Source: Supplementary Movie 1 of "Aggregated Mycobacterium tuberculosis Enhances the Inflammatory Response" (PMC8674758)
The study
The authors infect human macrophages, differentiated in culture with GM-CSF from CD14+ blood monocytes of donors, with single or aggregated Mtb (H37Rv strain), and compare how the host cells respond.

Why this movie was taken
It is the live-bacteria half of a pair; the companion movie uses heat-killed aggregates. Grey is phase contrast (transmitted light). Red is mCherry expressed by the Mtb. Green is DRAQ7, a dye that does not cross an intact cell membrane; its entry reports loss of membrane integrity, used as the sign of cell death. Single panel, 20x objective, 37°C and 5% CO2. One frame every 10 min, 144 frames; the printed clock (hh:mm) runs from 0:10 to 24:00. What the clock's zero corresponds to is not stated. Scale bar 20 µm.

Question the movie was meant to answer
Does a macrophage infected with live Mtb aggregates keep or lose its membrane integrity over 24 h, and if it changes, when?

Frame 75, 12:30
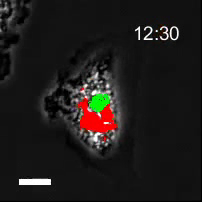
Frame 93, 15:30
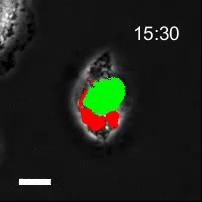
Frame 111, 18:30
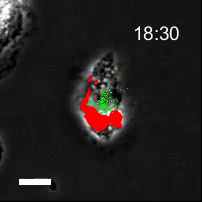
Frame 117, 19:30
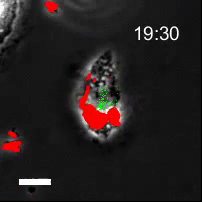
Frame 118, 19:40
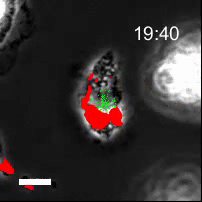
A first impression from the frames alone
The nucleus appears to swell for about 2 h, then bursts within one frame and sends a DRAQ7 plume beyond the cell outline. The DRAQ7 area grows steadily from 14:20 through 15:00 to 15:40. By the earlier note it peaks at 16:10 and has broken into a core and plume at 16:20. At 16:30 part of the plume lies beyond the phase-visible outline, only on the flank opposite the bacterial arm. Slow expansion, sudden failure and one-sided exit resemble a pressurised chromatin mass tearing its envelope at one point and leaving through a breach in the corpse. Macrophage extracellular traps are known in Mtb infection; here the DNA would leave about 4 h after the first dye entry, from a corpse that already looks inert. That would be a passive, post-mortem release rather than an active one. The thresholded signal exaggerates area and makes the plume grainy, so its extent is uncertain.

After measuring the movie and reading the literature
A dead macrophage's stained DNA spills out sideways
In one macrophage killed by live tuberculosis bacteria, the area stained by a DNA dye grows over about two hours, then stained material spills out on one side and fades, but the movie cannot show whether the nucleus really swelled or burst.

What cannot be tested comes first. The green channel is a saturated on/off overlay, with no nuclear-envelope, histone or membrane marker, so this movie cannot show that a nucleus swelled under pressure or tore. It follows one dying cell.

In that cell DRAQ7 enters at about 12:00 and the stained area stays small for two hours (224-300 px). It then grows from 252 px at 14:10 to 1411 px at 16:10. At 16:20 the smooth mass becomes a core plus a grainy plume. In that one step 333 pixels vanish and 187 appear outside the old outline, 183 of them on the right flank, up to 5 um away and later 10 um. The nine steps before never lost more than 24. Registration finds 0-1 px of movement, and forcing a 1 px shift does not remove the effect. A change of gain or threshold cannot add pixels on one side while removing more elsewhere. Stained material, most simply DNA, therefore moved outward. It was not a burst: the area falls over more than an hour, and then the stain fades.

The growth before it is much less certain. I first measured it as lopsided, but the cell shifted during those frames. After registration the mask widens by about 5-10 um in every direction. The bacteria beside it move at most 2 px while the stained area nearly doubles. A swelling body should push them; a brightening spot seen through a threshold would not, nor would DNA leaking through an open corpse. The bright right rim is only hidden by the overlay and is seen again later. Phase brightness declines gradually before growth and partly recovers, so I withdraw the idea of an abrupt second lysis.

Does it repeat? The heat-killed movie has no death. Figure 4A shows one further live-infected cell whose stain also enlarges, without comment and without a plume by 14 h. Enlargement is 2 of 2 deaths seen, and the plume 1 of 2.

DNA release after membrane rupture has been filmed in Mtb-infected human macrophages, in about a third of dead cells, and judged unlikely to follow the NETosis pathway. Traps induced by clumped or cording bacteria are known from fixed cells. This is one more case of that kind, with a long delay of about 4 h 20 min. Raw DRAQ7 intensity with a lamin marker, over many deaths, would decide whether the growth is real.

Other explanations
1. Threshold glow for the growth phase (brightening dye, nucleus of nearly constant size): about 45%. For: binary saturated mask, near-isotropic growth of 5-10 um, neighbours hardly moved, and a step at frames 85-86. Against: it must reach about 8 um beyond the nucleus, and it cannot explain frame 98. It could coexist with a real later spill.

2. Pressurised nucleus tearing at one point (first reader): about 15%. For: growth then one-sided exit. Against: no displacement of neighbours, no envelope marker, gradual decline. In neutrophils lamin fails when swelling starts, not at release.

3. Active macrophage extracellular trap formation: about 10%. For: METs known with clumped or cording Mtb. Against: dye entry precedes the spill by about 4 h 20 min, here in 1 cell. A programme started before death is not excluded.

4. Drift or focus change at 97->98: under 3%.

5. Flow or another cell pulling DNA out: about 5%. Reported elsewhere; nothing touches that flank at frames 97-99.

6. Fading by dilution, nuclease or bleaching: cannot tell.

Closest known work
Nearest: PMC13470034 (passages opened; its videos not seen). Same: H37Rv, human monocyte-derived macrophages, live imaging, DNA release only after membrane rupture; about 32% of dead hMDMs, and on average 106 min after dye entry in THP-1. GSDMD not required in THP-1; NETosis pathway judged unlikely. Different: the passages read do not report the stained area before release or a one-sided plume that fades. Left as new: only the timing (about 4 h 20 min) and shape in 1 cell.

PMC3666134 (opened): METs from nuclei of heavily infected human macrophages, more with clumps; fixed cells.

PMC5483443 (opened): cording Mtb induces METs, ESAT-6 dependent; fixed cells.

PMC6138659 (opened): in neutrophils chromatin area expands and bursts the membrane; there swelling precedes membrane rupture.

PMC5319838 (opened): same group and DRAQ7 assay; passages read report no swelling or release.

PMC5350509 (opened): could not detect METs in its system.

PMC6294780 (opened): pyroptotic mouse macrophage nuclei condense at rupture.

PMC9907214 (opened): review of extracellular chromatin.

PMC12350110, PMC8732379: search listings only.

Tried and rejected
My own earlier claims, withdrawn: lopsided growth steered by the bacterial clump (failed after registration); loss of the bright right rim as a breach (rim merely covered by overlay); an abrupt second loss of cell density that triggers growth (dimming is gradual and partly reverses). Drift or refocus as cause of the plume: rejected. Overlay order hiding the lower edge: rejected, green overrides red. Frame 49 green is a passing dead cell seen once, not followable. Movie 2 cannot serve as a control for events after death (0 deaths). Searches on serum nuclease and passive DNA release gave no closer case.

